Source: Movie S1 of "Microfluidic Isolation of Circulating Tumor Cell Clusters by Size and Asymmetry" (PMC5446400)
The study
The authors build a continuous-flow, two-stage chip that uses deterministic lateral displacement (arrays of micropillars with shifted rows) to sort CTC clusters, and test it with cultured clusters grown from the blood of breast cancer patients.

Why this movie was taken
It is part of explaining how clusters behave in the first stage. It is a high-speed video of one two-cell cluster in an array of cylindrical pillars in a 90 µm high Stage 1 device. By design, Stage 1 pillars are 50 µm in diameter with 63 µm gaps, a row shift of 1/7 and a nominal critical diameter of 30 µm. Greyscale, single panel, no fluorescent marker described for this movie. No clock or scale bar is visible in the frames supplied; frame rate, flow rate and carrier fluid are not given for this movie. The file was matched by its caption and order; other movies also show cylindrical pillars.

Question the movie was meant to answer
How is a two-cell cluster oriented, and what path does it take, as it passes through the tall array of cylindrical pillars?

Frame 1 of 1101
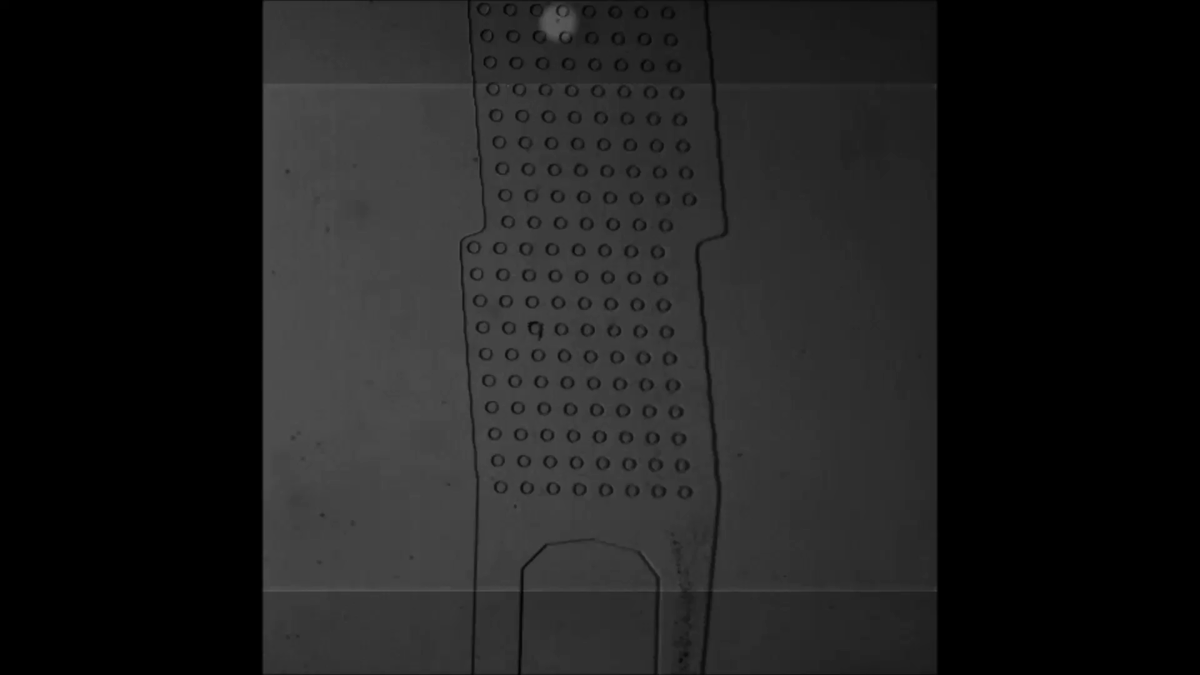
The system is a pair of breast cancer cells, probably held together by cell-cell junctions, carried through a pillar array that sorts by size. Cultured tumor cells are typically 15-20 µm across, so a doublet would be about that wide and perhaps 30-40 µm long, straddling the nominal 30 µm critical diameter. In deterministic lateral displacement, a particle wider than the critical size is bumped along the tilted pillar columns, while a smaller one follows the streamlines and zigzags, slipping back through a gap about every seven rows at a 1/7 shift. The doublet's orientation could therefore decide its route: aligned with the flow it presents one cell's width, whereas tumbling or lying crosswise presents its length. The 90 µm height also leaves it room to tilt out of the image plane.

The likely doublet is a small dark body in the open fluid between the first two visible pillar rows, picked out by a round bright patch that looks like a spotlight added by the authors. It is compact here, so its two cells and their axis cannot be told apart. The array ends above a dividing island, so flow probably runs toward that fork. Irregular dark material, too large for a doublet at roughly 60 µm, clings to one pillar in the lower segment. Granular material lies in the outlet branch on the side toward which the columns tilt, where bumped clusters would go. A dark speck below the last row could be a cell or dirt.

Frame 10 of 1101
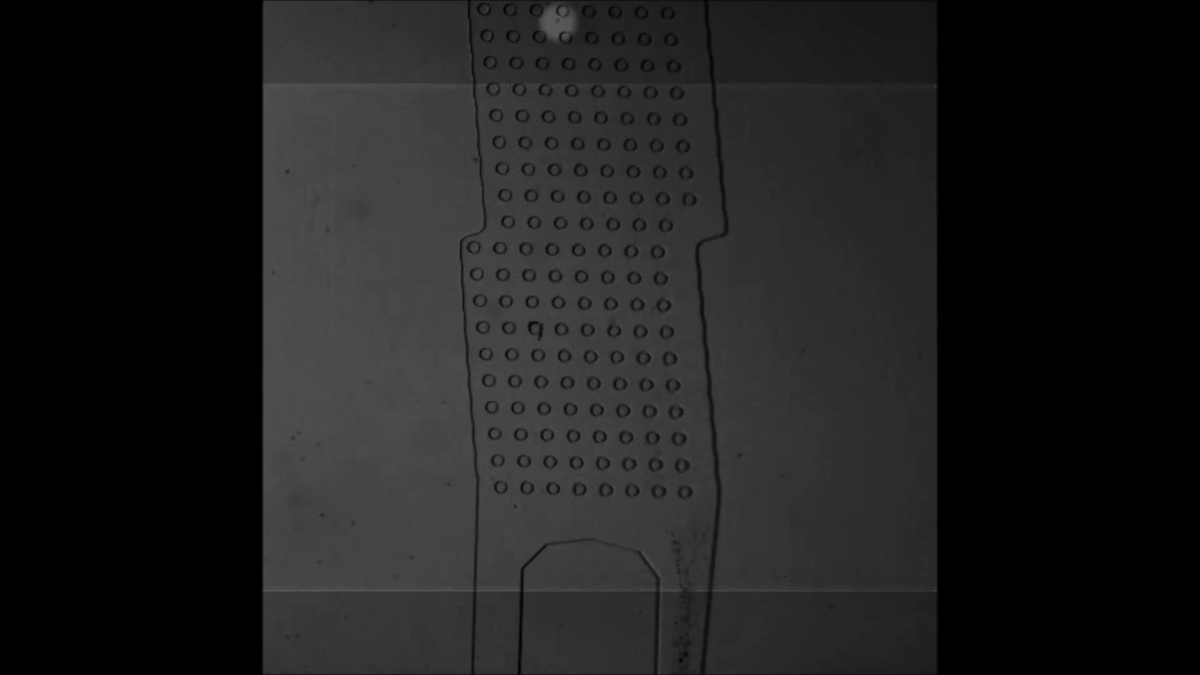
The likely doublet has not moved over these nine frames: it stays in the open fluid between the first two visible rows, inside the bright patch, so its orientation and path are still unknown. The speck below the last row and the grains in the outlet branch do not move either. Two bodies lying free of any pillar, far apart, would hardly stop together in flowing fluid, so either the flow is halted or the playback is held on a still while the spotlight points out the cluster.

Until something moves, the stillness of the dark material on the lower-segment pillar does not show that it is resisting drag, and the speck could still be freely suspended. The doublet remains a compact body with no visible axis. An unstained pair seen partly end-on, one cell above the other in the tall channel, would look like this, as would a single small cell.

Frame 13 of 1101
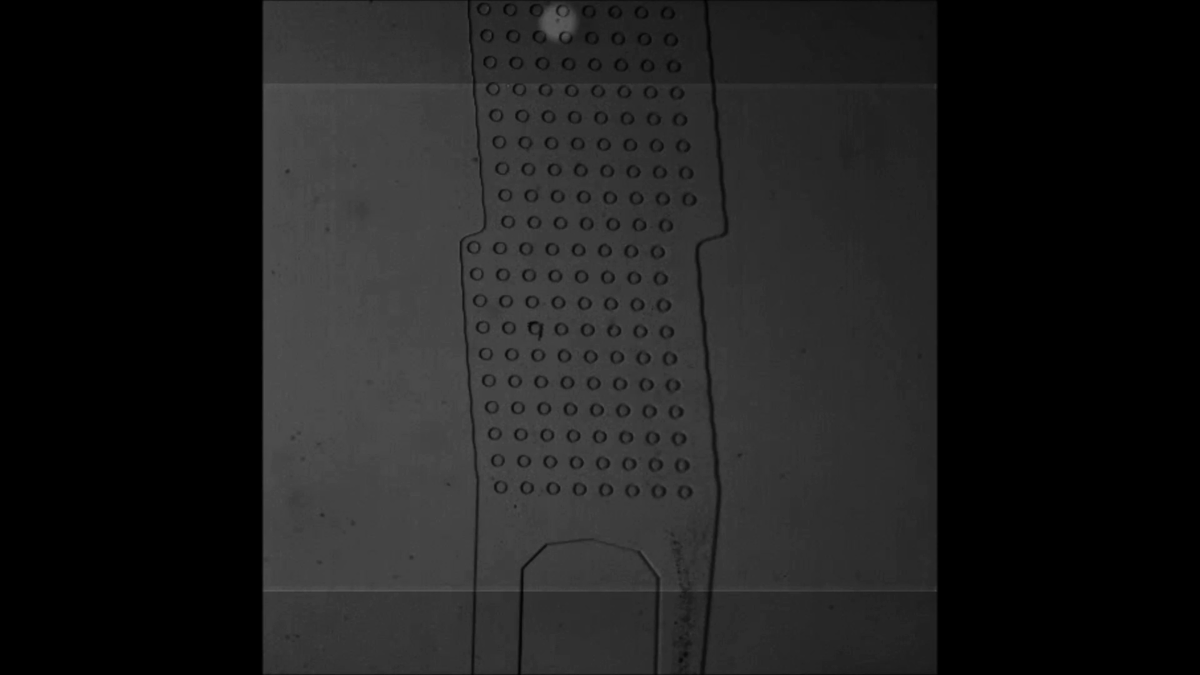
The candidate doublet, the small dark body inside the round bright patch, stays in the same place in the open fluid between the first two visible pillar rows throughout this interval. At this size the two cells cannot be told apart, so I cannot say whether their shared axis lies along the flow, across it or tilted into the channel's depth.

Nothing else moves either, including the grains in the outlet branch and the speck below the last row. Either the flow is very slow on this time scale or the playback is held on a still to point out the cluster, which I think more likely. If it is held, the immobility of the material on the lower pillar is not evidence that it resists drag. If the candidate is the doublet, it is near the start of its visible path, with both bumping and zigzagging still possible.

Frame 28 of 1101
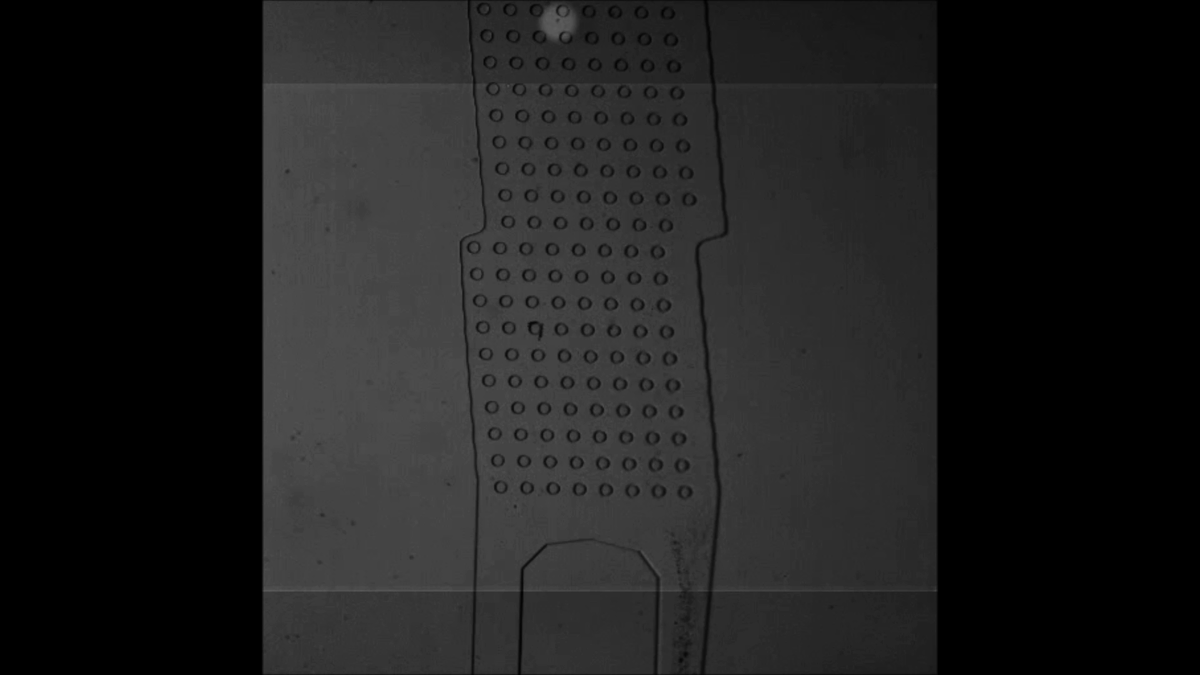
The candidate doublet has not advanced: it still lies in the open fluid between the first two visible pillar rows, inside the bright patch. The grains in the outlet branch and the material on the lower-segment pillar also keep their arrangement. A cluster suspended in flowing fluid should be carried along, so such complete stillness fits a held opening image better than a cell pair stuck in mid-gap, where no pillar touches it. Halted or very slow flow is still possible.

This interval therefore says nothing about bumping, zigzagging or cell adhesion. Judged against the pillar spacing, the dark body is only roughly 15 µm across, closer to one cell than to the 30-40 µm length I expected for a doublet. It may be a pair of small cells, a pair seen end-on because its axis tilts into the channel's depth, or just the darkest part of a nearly transparent pair.

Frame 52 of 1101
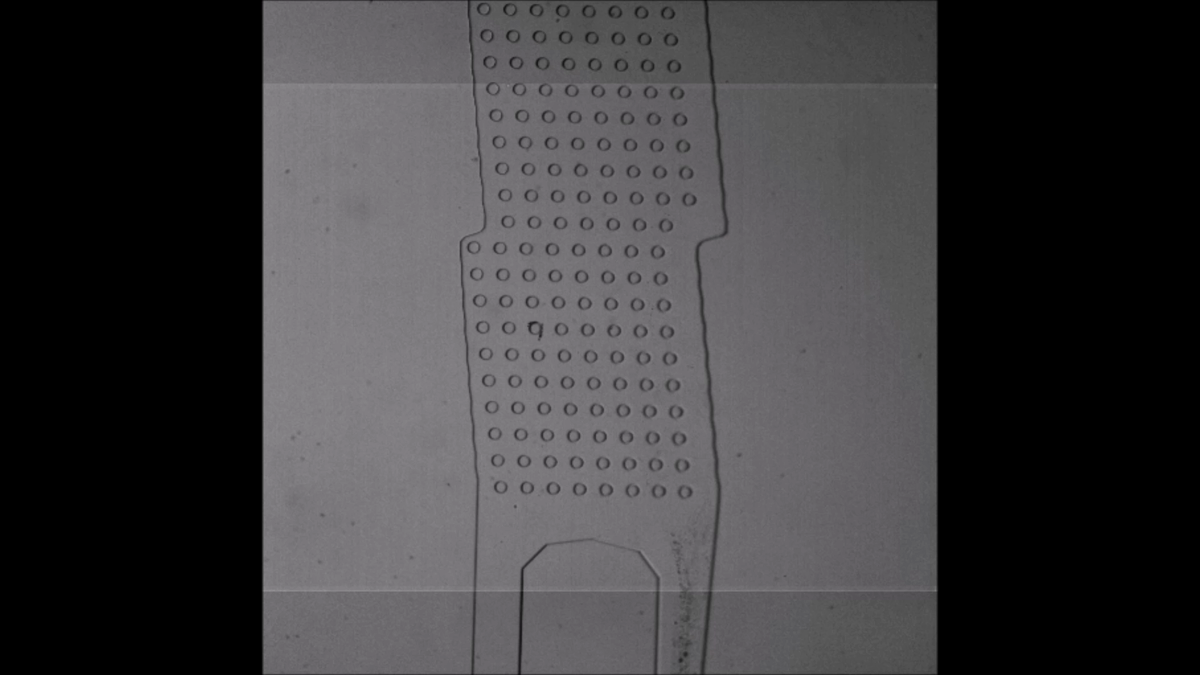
The candidate doublet has still made no measurable progress, but it is now more likely to be the cluster the authors are following. The bright patch has gone and the rest of the field has lightened, while the small dark body remains in the same place, so the patch was a spotlight over a dimmed image, not part of the cells or the fluid. This fits an opening still used to point out the cluster, and gives no sign that the cells are adhering or the flow has stopped.

In the clearer view the body lies close to the outlet-facing side of a first-row pillar, perhaps 10 µm from its surface, which corrects my earlier "mid-gap". If flow runs toward the fork, the pair has probably just passed that pillar, and the next row should show whether it is bumped or slips through. Its two cells remain unresolved, so its orientation is unknown. The grains and the material on the lower pillar show no clear movement.

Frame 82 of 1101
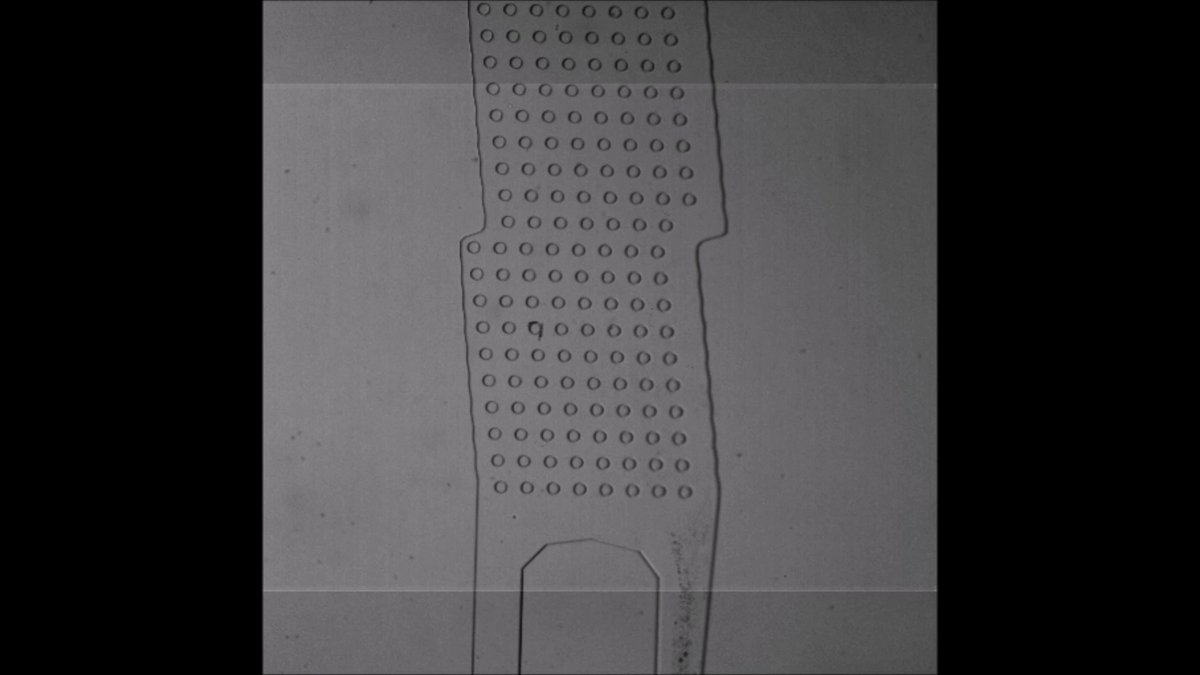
The fluid is now carrying the doublet through the array, toward the fork, and its two cells have come into view. The compact body has opened into two dark spots about 14 µm apart, lined up within roughly 10° of the flow, where they had overlapped almost completely. The pair has therefore swung out of a foreshortened, partly end-on posture into the image plane as it began to move. If the cells touch, each is about 14 µm across and the pair roughly 28 µm long, so lengthwise it presents one narrow cell's width to the gap.

The pair has moved about 35 µm from the first-row pillar toward the flank of the next row's pillar, with little sideways shift, so for now it follows the local stream. The speck below the last row moved perhaps 50 µm the same way, so it is freely carried and the opening was a held image. The material on the lower pillar stays put in this flow, so it is adhering or wedged, and the outlet grains have probably settled or stuck.

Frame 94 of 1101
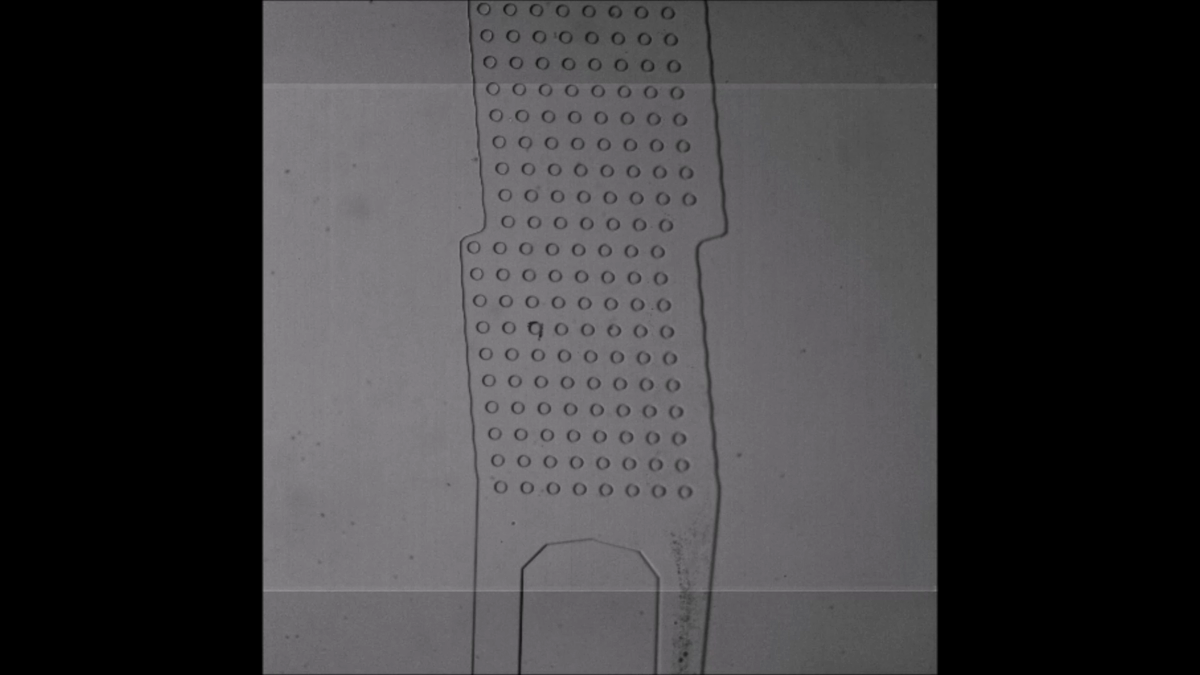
The fluid has carried the doublet into the second-row gap, where it lies beside the flank of one pillar, its centre about 20 µm from the surface. It advanced about 25-30 µm with almost no sideways displacement. The two cells remain visible, still about 14 µm apart and nearly along the flow, but their axis has begun to swing, by roughly 10°. Fluid beside a pillar is slower than fluid in mid-gap, and this steep shear would turn a doublet in the way now starting. The separation has barely changed, so the pair is still close to the image plane.

This gap does not yet test the sorting. The column tilt carries this pillar away from the pair's straight path, while the column on the opposite side of the gap closes in over later rows. Contact there should reveal whether the pair is bumped or slips through. The speck below the last row moved a similar distance toward the fork. The material on the lower pillar and the outlet grains stay put.

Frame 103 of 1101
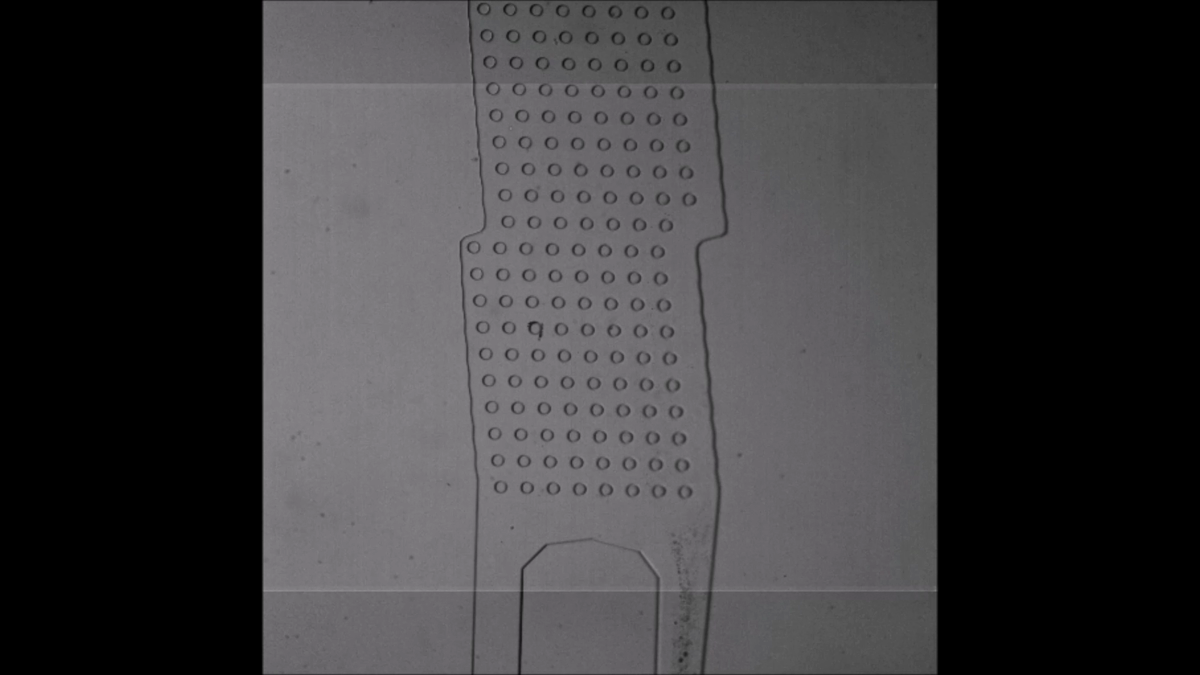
The shear beside the second-row pillar is turning the doublet. Its axis has swung by about another 20°, so the leading cell points toward the pillar and the trailing cell lies farther out in the faster stream. That is the sense in which slow fluid at the pillar and fast fluid in mid-gap would rotate it. The two cells stay about 14 µm apart, so this is a turn within the image plane, not a tilt into the depth, and they stay together.

The pair advanced about 28 µm in these nine frames and its centre is now just past the pillar's widest part. It sped up there, as expected where the fluid squeezes through the narrowest part of the gap, with no sign of adhesion or a collision. It shifted sideways by only a few micrometres. The approaching column on the opposite side is still some tens of micrometres away, so bumping has not been tested. The material on the lower pillar and the outlet grains remain in place.

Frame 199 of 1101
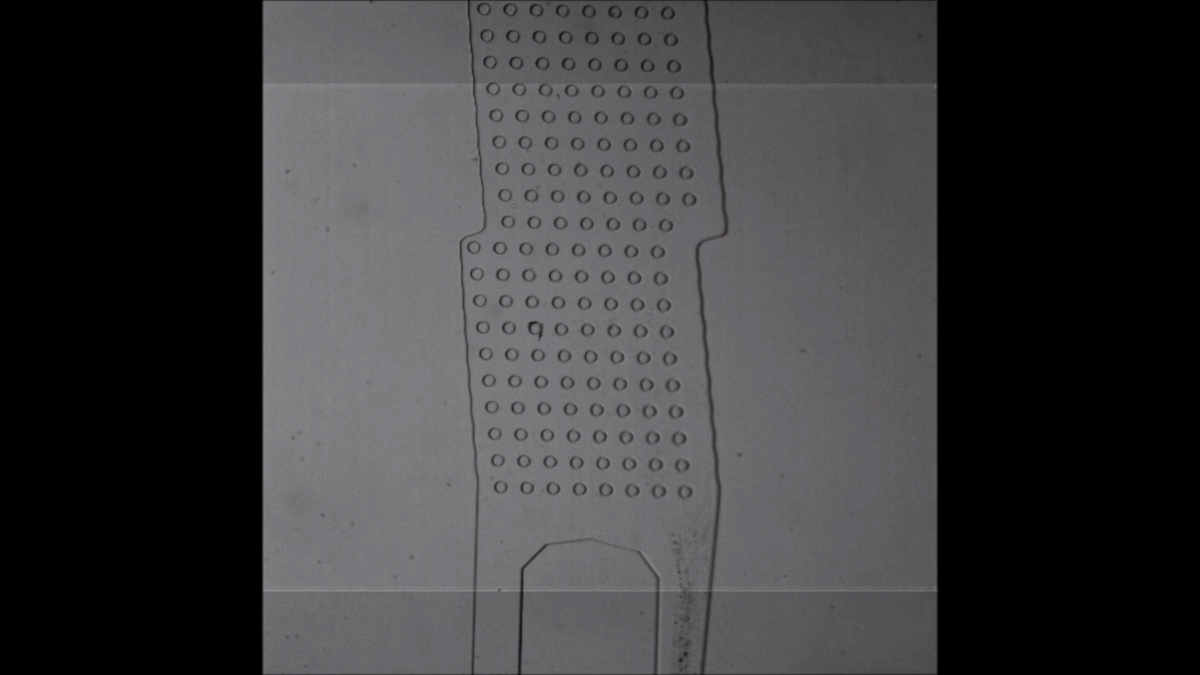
The fluid has carried the doublet through two more rows, about 240 µm, and it tumbled on the way. Just below the second-row pillar its axis swung crosswise to the flow at about frame 125, with the cells' separation shortening to about 10 µm, and by about frame 150 the pair was lengthwise again, having turned by nearly half a turn. Around frames 187-195 it shrank to one compact dot, the two cells probably lying one above the other in the channel's depth, before reopening to about 13 µm and roughly 20° from the flow. The rotation is therefore three-dimensional, and the cells stay joined through it.

It shifted only 10-15 µm in the direction of the column tilt, under half the shift of the pillars, and lies near the middle of the fourth-row gap. It is not locked to the columns as in bumping, and the approaching column's surface has closed to about 30 µm. Its average pace shows no trapping.

The speck ahead has entered the outlet branch opposite the one with the grains, confirming flow toward the fork. The material on the lower pillar still holds.

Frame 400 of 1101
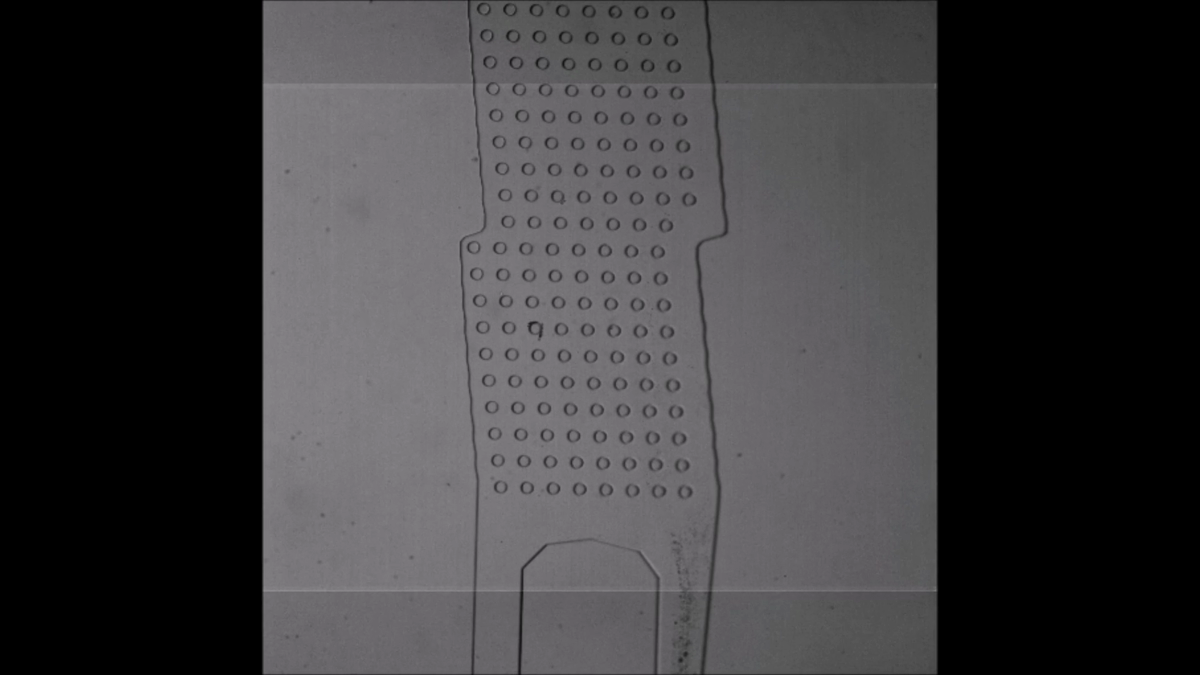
The doublet has met the approaching column. The fluid carried it about 450 µm down to the eighth row, with only about 20 µm of sideways shift while the columns moved over by more than 50 µm. It ran along the seventh-row pillar and then so close to the eighth-row pillar that its near surface was probably touching. Its centre passed within about 7 µm of that pillar, with the axis tangent to the surface, so the pair presented one cell's half-width. It is now leaving the pillar's outlet-facing flank, on the side toward which the columns tilt.

The pair turned strongly as it met the pillars. After another brief end-on passage near frame 260, it swung through crosswise between the seventh and eighth rows and onward, well over half a turn, in the opposite sense to its earlier turn beside a pillar on its other side. That reversal fits local pillar shear. Its pace fell by roughly half near these pillars, through slow fluid and probably contact, but it did not stick. It has been neither carried over with the column nor seen to cross behind it.

